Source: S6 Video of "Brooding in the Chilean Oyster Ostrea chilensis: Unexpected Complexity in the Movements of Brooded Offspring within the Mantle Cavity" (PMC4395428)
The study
Females of this oyster keep their offspring free in the mantle cavity for about eight weeks. The authors put a 2.5 mm endoscope through a hole cut in the shell of living adults and film how the gills, food grooves and labial palps handle food and offspring, comparing early embryos with later veligers.

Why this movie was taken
It is one of the recordings of females brooding veligers (shelled larvae, 6-7 weeks of incubation, mean shell size 432 µm), here at the ventral food groove of the mother's gill. Oysters were in seawater at 17-18°C with Isochrysis microalgae. It is a single circular endoscope view under xenon white light, with no fluorescent markers; colours are natural. Red plastic particles were added in pulses during filming in this study, but whether any are visible here is not stated. Overlaid text gives a title and marks anterior (lower left) and posterior (upper right). There is no clock or scale bar; frame interval is not stated.

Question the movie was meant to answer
How do veligers behave at the ventral food groove: do they move, in which direction, and do they stay in contact with it?

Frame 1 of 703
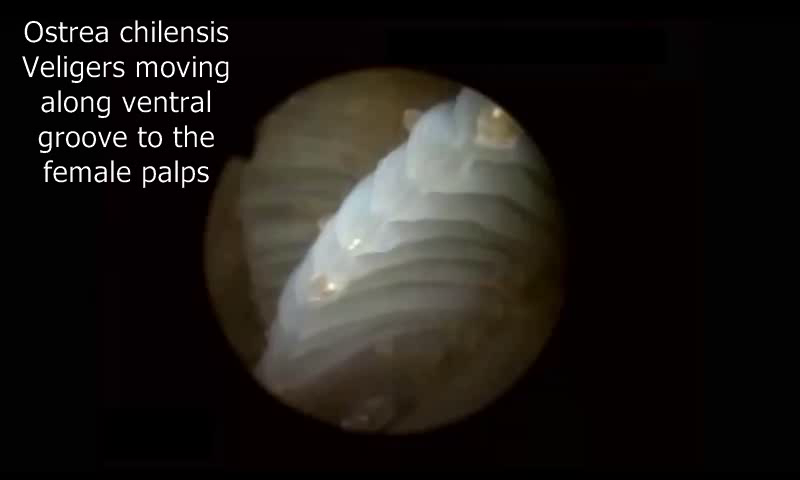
The mother's gill is both her feeding organ and the surface her brood lives beside. The pale ridge crossing the view is the free ventral edge of one demibranch, with the plicae, the pleats of ciliated filaments, running up to it; another pleated gill surface lies behind. In bivalves generally, lateral cilia drive water through the gill, frontal cilia carry captured particles to a groove along the margin, and the groove moves them, usually in mucus, to the labial palps for sorting and ingestion or rejection (PMC10127303).

Veligers brooded for 6-7 weeks enter this same space with a shell and a ciliated velum of their own, so they could ride the mother's conveyor, swim, or do both. The recording tests whether they travel along the groove, which way, and whether they stay on it.

At this moment two tan, shelled-looking bodies lie on the margin, widely spaced, with a small paired glint between them that is too small to be a larva and is probably a particle; two more bodies protrude from the far side. The larger ones are probably veligers. The most posterior ends in a pale, squared band facing anteriorly, which may be its velum. The margin is scalloped where the plicae meet it, and the groove is not packed with a visible food cord. One frame cannot show transport; the title's direction, toward the palps, remains to be tested.

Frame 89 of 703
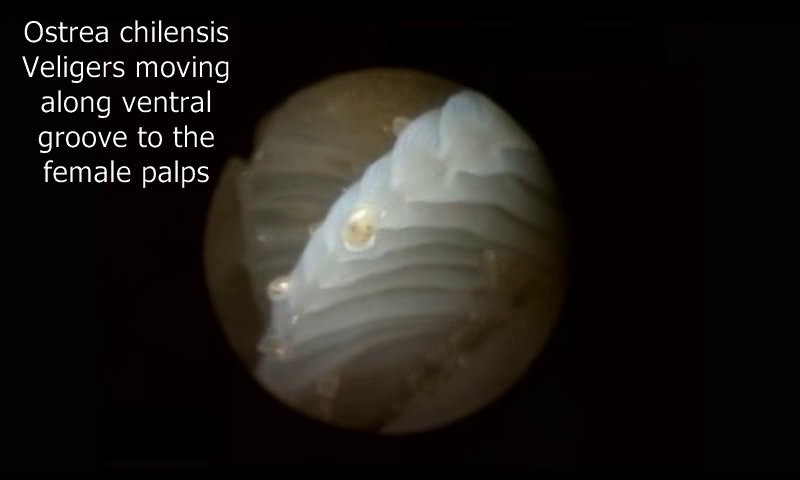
The mother's groove is now visibly carrying veligers toward her mouth. A shelled larva that began at the posterior end of the visible margin has glided about four of its own shell lengths anteriorly, steadily and staying on or just beside the margin. A smaller-looking body ahead of it travels the same way, and another veliger emerges on the far side of the edge and advances along it. The title's direction, toward the palps, therefore holds here. The gill margin itself shifted anteriorly early on, but by less than about half a shell length, so most of this is travel over the gill.

The leading larva keeps roughly the same orientation rather than tumbling, with a glassy, glinting shell behind and a thick pale band across its anterior end. That band was flared and squared at first and then more rounded, so it is probably the velum, at least partly extended and held foremost. Its beating could add thrust. Yet the small paired particle on the groove takes the same path with no velum, as does a tiny fleck just behind the larva, so the mother's cilia, perhaps with mucus, are enough to move things this way.

Transport is not uniform, since two bodies on the far side barely move.

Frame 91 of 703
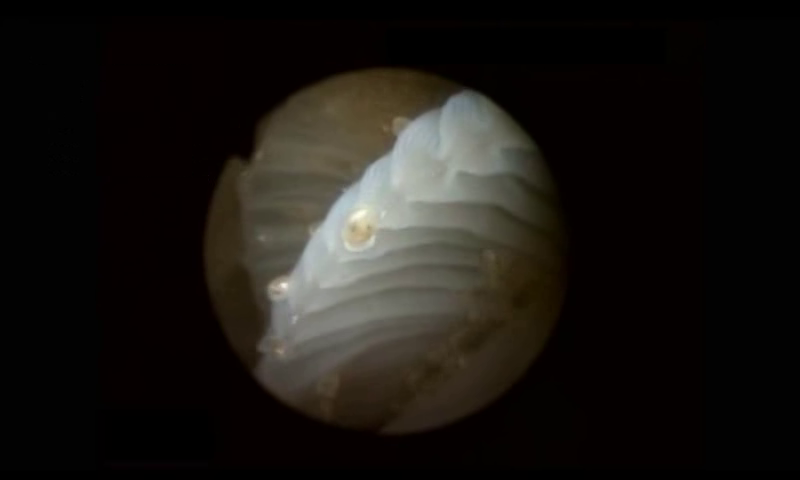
The mother's gill and the veligers on it did not visibly change over these two frames; only the title disappeared. The leading larva still lies flat against the ventral margin in the same orientation, and its neighbours on the far side hold their places. At the average pace seen earlier, about four shell lengths in 88 frames, it would advance less than a tenth of a shell length here, so this stillness is not evidence that the groove's cilia stopped or that the larva let go.

The larva's glassy, rounded part trails and probably is the translucent shell, with the tan visceral mass and two dark patches showing through. The thick pale band lies only across the anterior end, which fits velar tissue better than a shell rim. Its cilia cannot be seen, so whether it adds swimming effort to the mother's ciliary transport remains open.

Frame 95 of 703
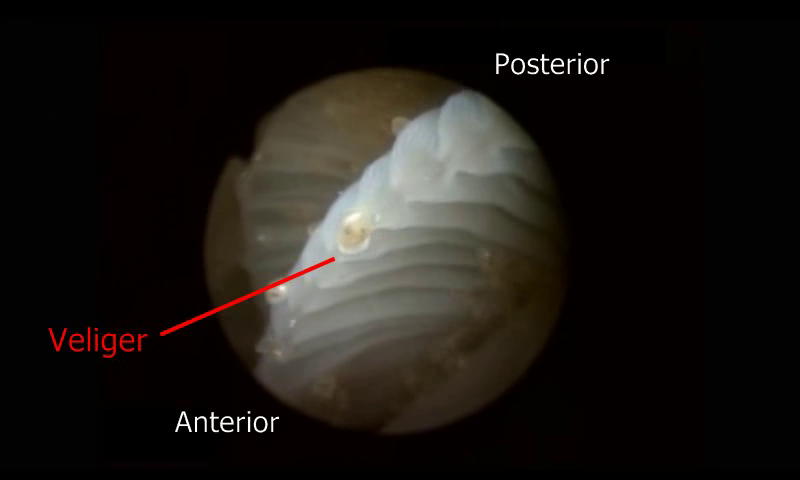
The mother's groove is still carrying its passenger forward. The authors' label now confirms the shelled body as a veliger, and their anterior and posterior marks confirm that its path runs toward the mouth end. In four frames it slid roughly a sixth of its shell length anteriorly, about the pace of its earlier glide, while the plicae beneath it stayed put. The larva is therefore moving over the gill, not being shifted by movement of the gill itself. Taking the mean shell of 432 µm, that is some 60-80 µm, but without a frame interval it gives no speed.

The fleck just behind the veliger kept its spacing, and the shelled body ahead on the margin also crept anteriorly by a smaller amount. A larva and a passive particle keeping step fits ciliary transport by the mother, perhaps in shared mucus, better than independent swimming. The pale band that is probably the velum still leads, however, so some larval contribution remains possible.

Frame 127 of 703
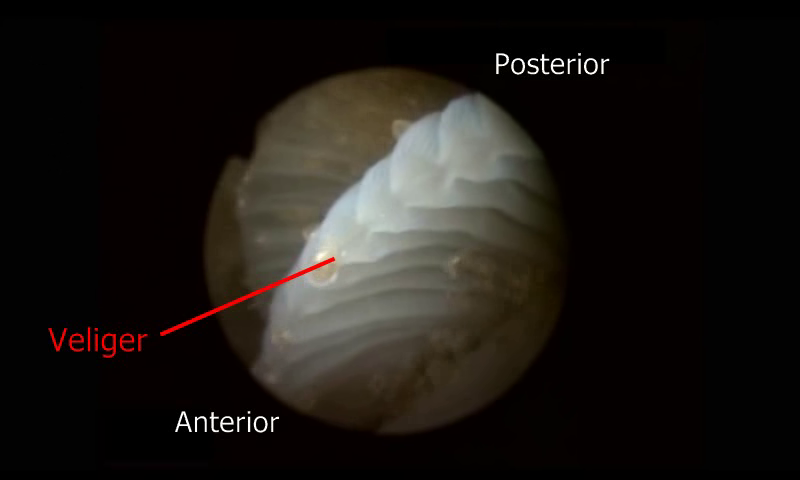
The mother's groove keeps moving her larvae toward the mouth. The labelled veliger slid anteriorly by about one shell length, crossing from one plica to the next while the gill folds beneath it barely shifted. It stayed against the margin and did not turn over, so it is still being carried in contact. Averaged over the interval, its pace is similar to or slightly below its earlier glide.

The shelled body ahead, probably another veliger, advanced by a comparable distance and came round from the edge onto the near face. The fleck behind the labelled larva stayed close to it. Larvae and a passive particle moving together continue to favour maternal cilia, perhaps with mucus, though velar help is not excluded.

Two bodies on the far side of the margin stayed put, so not everything touching the gill is conveyed. Blurred tan bodies over the plicae moved toward the margin; they may be veligers on the filaments or adrift above them.

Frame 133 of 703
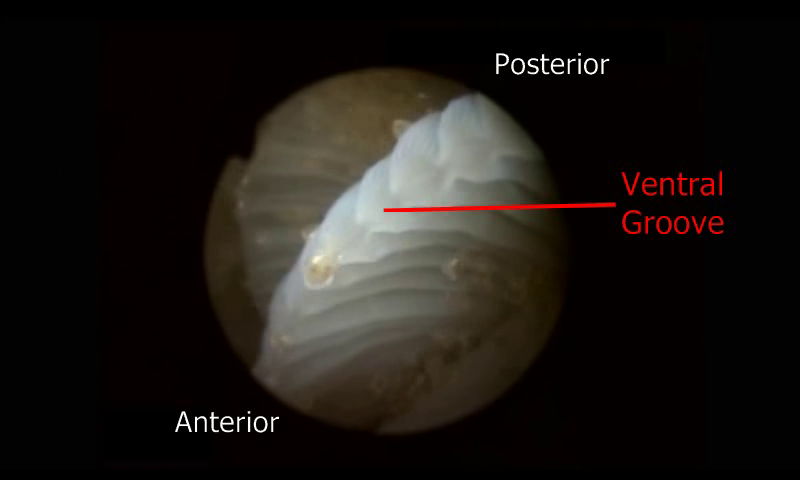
The mother's groove is still carrying the labelled veliger toward her mouth. The larva slid anteriorly by about a fifth of its shell length in six frames, in line with its recent average pace, without turning over or lifting from the margin. The authors' new label places the ventral groove on the scalloped band where the plicae end, just posterior to the larva. This supports reading its path as travel along the groove, although the larva is wider than any channel that can be made out and probably rides on its lip.

A body on the far side of the margin, less than about two shell lengths from the moving larva, held its place. Conveyance therefore appears local, probably depending on contact with the right ciliated tract, though that body could also be attached.

Tiny flecks now appear in the water beyond the posterior margin, so some material is suspended off the gill. With the pointer gone, the larva still shows a pale crescent across its leading end, probably the velum, though its cilia cannot be seen.

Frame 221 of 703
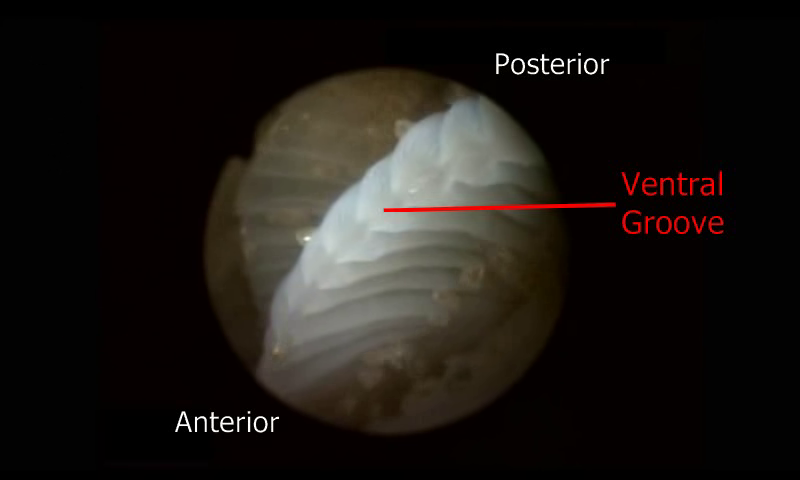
The mother's groove has carried the labelled veliger almost to the anterior end of the visible margin. It travelled nearly three shell lengths without a clear stop or reversal, staying beside the edge. The shelled body ahead left the view, and the labelled larva now lies close to where that one had been, so successive veligers follow the same ciliated route. Its dimmer, smaller outline probably means it is receding from the endoscope along the curved gill.

New tiny flecks on the posterior groove moved anteriorly and look faster than the veliger does now. The comparison misleads, because every passenger seems to slow as the margin recedes: when the larva itself crossed that stretch of groove it went at least as fast as these flecks. Place for place, a shelled larva and a fine particle therefore travel at nearly the same pace, which is what a moving ciliary, perhaps mucous, carpet would produce. There is no sign that the larva's bulk holds it back.

The two far-side bodies stayed near their places, though one now glints more strongly and may have tilted. Several translucent tan bodies, probably veligers, shifted over the plicae without joining the groove.

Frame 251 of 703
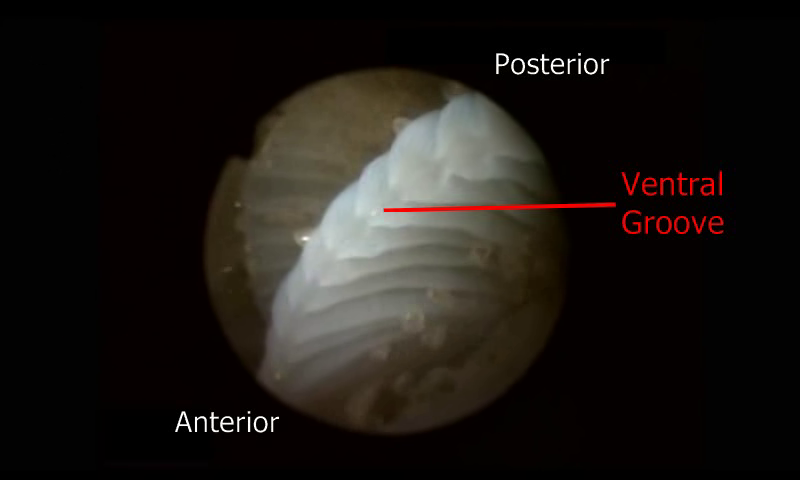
The mother's groove keeps delivering material toward her mouth as the labelled veliger nears the anterior limit of view. The larva slid on by about another shell length at a pace close to its recent one, and is now little more than a glint at the edge, still on the margin. A fleck following well behind covered about half as much distance again, but on a nearer stretch of the groove that the larva had itself crossed at least as fast. Foreshortening therefore accounts for the difference, and large and small passengers still appear to share one pace.

Off the groove, larvae follow different rules. At least two translucent bodies over the plicae, probably veligers, moved posteriorly across the folds, opposite to groove transport, while another barely shifted. Frontal cilia would be expected to carry captured items along the filaments to the margin, so these are probably above the gill, swimming or drifting in its water currents. A companion recording from the same study is titled as a female counter-current dispersing veligers toward the inhalant area, which is one candidate for the flow.

The two far-side bodies held their places, so contact with the gill edge alone does not ensure conveyance.

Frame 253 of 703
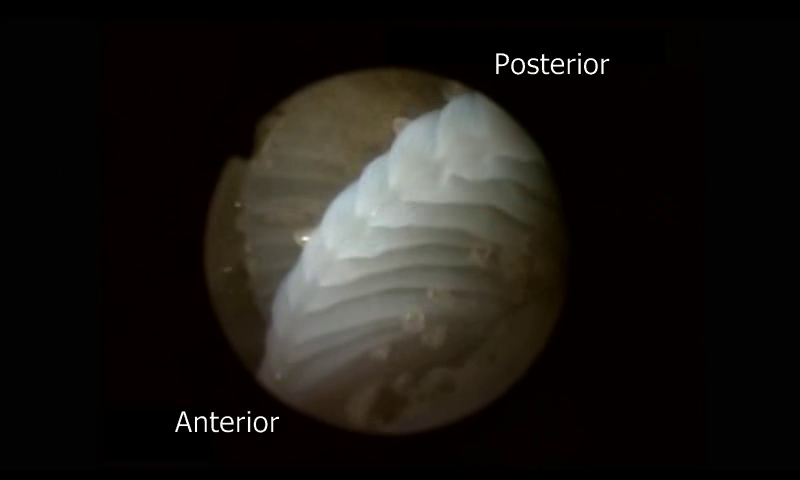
The mother's gill and the larvae around it did not visibly change over these two frames; only the groove label was removed. At its recent pace, about one shell length in 30 frames, the labelled veliger would advance less than a tenth of a shell length here, so its apparent stillness near the anterior limit of view does not mean that ciliary transport paused. The veligers over the plicae and the two far-side bodies also hold their places, but the interval is too short to tell drifting larvae from attached ones.

With the pointer gone, small flecks can be seen lying on the scalloped margin where the plicae end, on the tract that carried the larva. The groove still holds only sparse material with no visible food cord, so veligers here are probably not being swept along inside a bulky mass of mucus and food, though a thin, transparent mucus layer would be invisible.

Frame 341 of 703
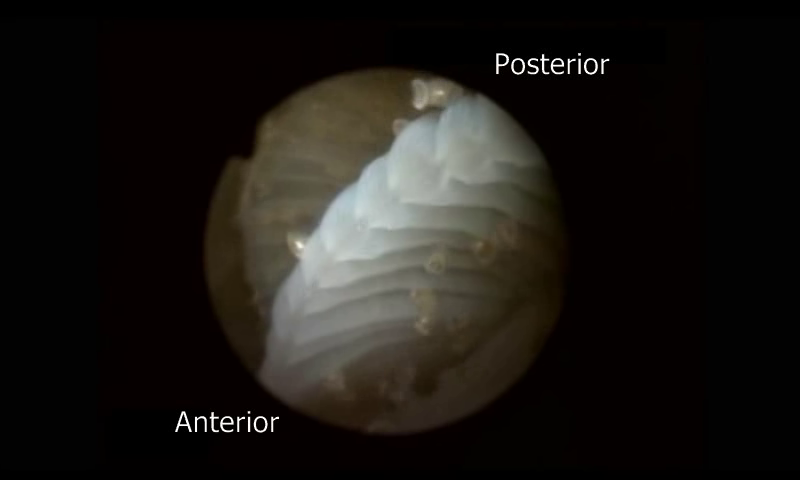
The mother's groove margin is bringing in another larva, and this one may show its own swimming organ. A translucent body crept anteriorly along the far side of the posterior margin and came into fuller view, a flared, pale-rimmed end leading and a shinier part behind. This is probably a veliger with its velum extended ahead of its shell, though two touching bodies could look similar. If so, velar beating could add to the mother's ciliary transport.

The earlier labelled veliger has left the view anteriorly. A fleck on the groove kept moving the same way at a steady pace, so the maternal cilia work without a larva aboard.

Over the plicae, movements differ. One probable veliger moved posteriorly, then stayed put; another slid about a shell length along a fold toward the margin, as frontal cilia might carry it. The two far-side bodies remain in place, but the more anterior one exposes more of its shell, suggesting it pivots where it is held.

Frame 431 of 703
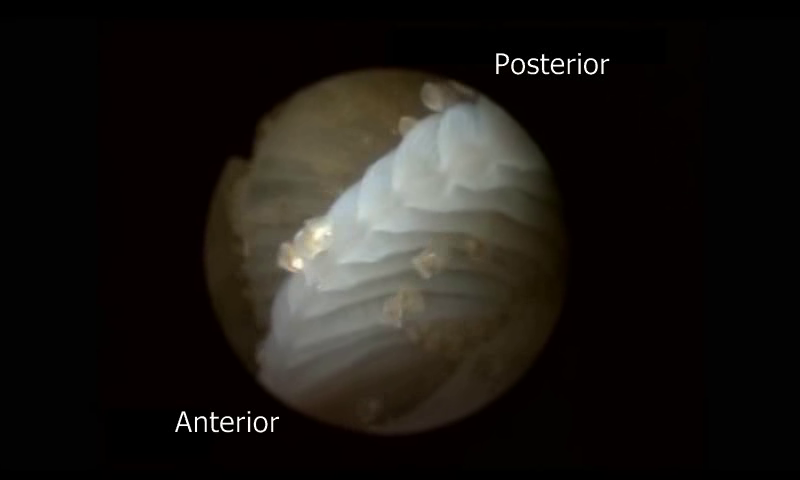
The mother's groove has carried another veliger toward her mouth, and this larva probably travelled with its velum open. It moved about five shell lengths anteriorly along the margin without a visible reversal. The flared, pale-rimmed lobe led at first and stayed joined to the shelled body, supporting a velum rather than two touching bodies. Later the outline was more compact, so the lobe had been partly withdrawn or turned from view, but pale scallops still edged the leading end.

This larva covered nearly twice the apparent distance of a fleck on the groove ahead of it. Part of that is perspective, since the larva began on a nearer stretch, and the fleck lingered at the lip of a plica before moving on. Even so, the larva seems to have moved somewhat faster than the labelled veliger did over a comparable stretch. Velar beating may add thrust, or the far lip of the edge may carry a faster ciliary tract.

It passed the posterior far-side body without displacing it and now meets or overlaps the anterior one. That body has pivoted and crept by roughly half a shell length, so it is only loosely held, if attached at all. More probable veligers edge in posteriorly, while those over the plicae turn and shift without joining the groove.

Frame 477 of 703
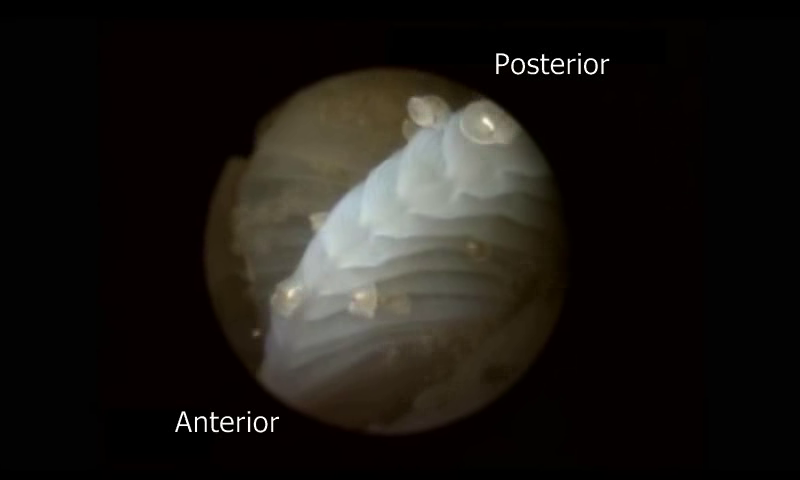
The mother's groove keeps carrying its passenger toward her mouth, and the encounter at the margin did not hold it up for long. The shiny veliger that had met the far-side body continued anteriorly by nearly two shell lengths, still against the edge. The body it met went the other way: the two outlines merged into one, then a translucent body emerged behind the shiny larva and slipped posteriorly, ending well over a shell length behind where the far-side body had been, before coming to rest on the far side of the edge. An exchange of identities cannot be excluded while they overlapped, but the glint of the shiny larva can be followed through. The far-side body was therefore not cemented to the gill, and any mucus or shell contact between the two was too weak to drag it along. It may have been pushed aside, or have moved itself.

Posteriorly, another larva with a clear, rimmed shell came over the margin onto its near face. A neighbour beside it, still on the edge, turned but barely advanced, so entry to the edge does not mean immediate transport.

Over the plicae, a probable veliger with a ragged, flared end, perhaps its velum, travelled more than two shell lengths anteriorly and toward the margin, passing a blurred companion that barely moved. Its slanting path across folds fits swimming or drifting better than frontal cilia alone, and it has not reached the groove.

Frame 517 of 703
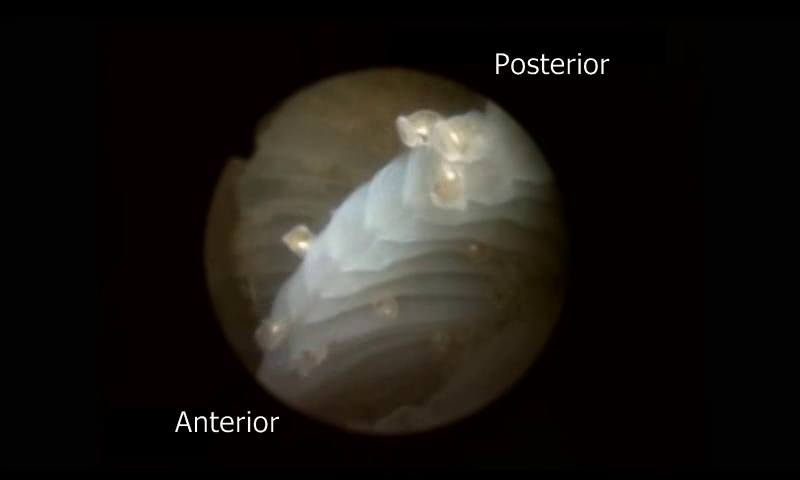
The mother's groove is now receiving a group of larvae. The clear-shelled veliger that had just come onto the near face first turned almost in place, exposing its tan visceral mass and a ragged, flared end, then advanced nearly two shell lengths anteriorly with that end leading. The flare is probably its velum, so its own beating may help steer it. Another larva came over the margin behind it, and its outline now overlaps both this leader and the slower neighbour, which turned and crept forward. Whether they touch is unclear.

On the far side, the translucent body left behind has itself advanced by about a shell length. Its earlier stillness was therefore a pause, not attachment. The shiny larva ahead moved a similar distance.

Over the plicae, the flared veliger covered more than two shell lengths anteriorly while its companion lagged. Another appeared, made a quick dash of about one shell length in a few frames, slowed, and disappeared from view. Such uneven speeds suit swimming or eddies better than steady ciliary conveyance.

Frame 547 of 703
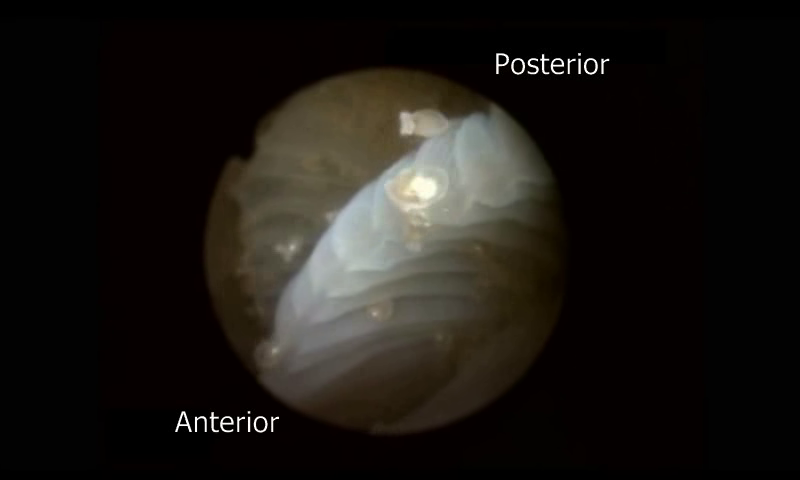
Contact with the mother's groove now separates carried larvae from free ones. The leader on the near face kept moving anteriorly by about a shell length, dimming as it became partly hidden, and the larva that came over behind it moved slightly more than its own length and now shows a strong shell glint. The two travel together, having passed the slower neighbour on the edge. That neighbour gained almost no ground and now projects beyond the margin, its squared, flared end, probably the velum, pointing anteriorly. An open velum alone therefore does not ensure progress; touching the ciliated tract probably matters more.

Two larvae left the margin within a few frames of each other and moved posteriorly. The translucent far-side larva lifted off and dimmed until lost from view. At the anterior end, the flared veliger from over the plicae crossed the edge and overlapped the shiny larva there; when they separated, one stayed on the margin and the other, probably the newcomer, travelled posteriorly off the gill. Both moved about two to four times faster than the carried pair, while the plicae beside them barely shifted, so the gill did not fling them off. Leaving almost together in the same direction suggests a shared water current, perhaps the maternal counter-current that the authors name in a companion recording, though swimming remains possible. Groove transport can be escaped.

The flared veliger's former companion over the plicae barely moved.

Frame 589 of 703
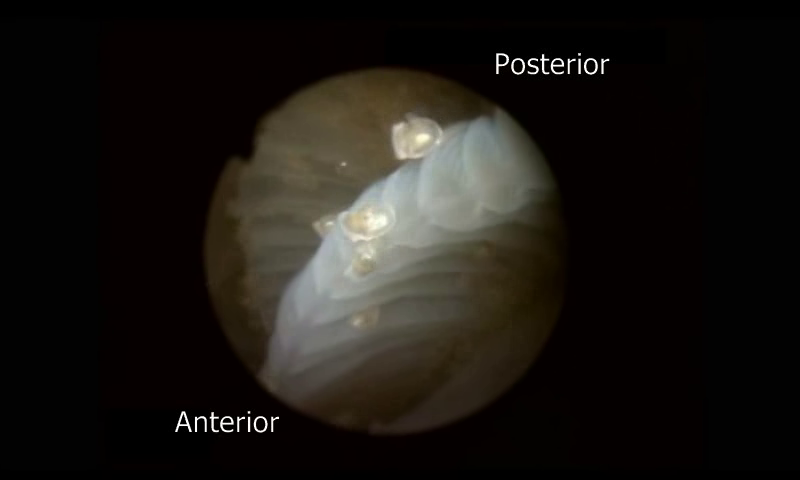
The mother's groove keeps moving the larvae that touch it, while one beside it stays behind. The glinting larva advanced about one shell length anteriorly in its usual orientation, with the former leader just below it keeping pace and coming into fuller view. Their nearly constant spacing suggests they share the same ciliary flow, perhaps with mucus. The posterior margin bulged and drew back slightly from its free edge, but not anteriorly, so gill movement does not explain their progress.

Off the anterior margin, the shelled body that had been travelling posteriorly reached the edge and stopped there, near the carried pair, then crept anteriorly much more slowly than they did. Reaching the margin ended its posterior run, but touching the far side of the edge did not bring full transport. A fainter body already there makes its identity less certain.

The larva projecting off the edge swung slightly posteriorly and abruptly rolled from a narrow profile to the broad face of its shell, its squared end still facing anteriorly but projecting less, and then regained a little ground. Velar beating could have turned it, but so could a water current. The shiny larva at the anterior limit faded from view.

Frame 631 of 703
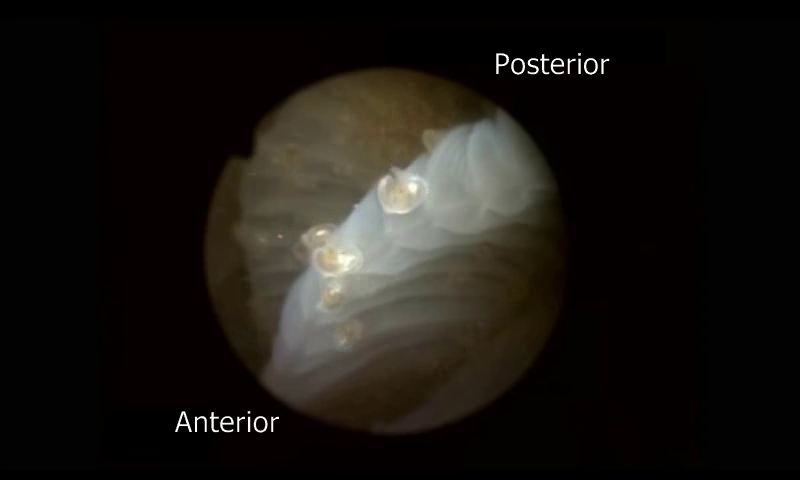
The mother's groove has regained its straggler, which supports contact as what sets a larva moving. The slow larva that had stalled on the posterior edge and projected beyond it turned gradually, came onto the near face of the margin and advanced about one shell length anteriorly, close to the pace of the pair ahead. It kept its broad face toward us, with a thin dark projection pointing off the gill. This may be velum, foot or adhering material, so self-propulsion remains possible.

The carried pair also moved about one shell length, keeping their spacing. They closed on the far-side larva, which crept only about half as far, so larvae at the same edge can still differ in how well they are carried. Another tan body, probably a veliger, appeared posteriorly.

A pale suspended fleck drifted onto the margin, showing that water can deliver particles there. A reddish one, possibly plastic tracer, moved away and then hung nearly still off the gill. Over the plicae, a probable veliger crept anteriorly by about half a shell length.

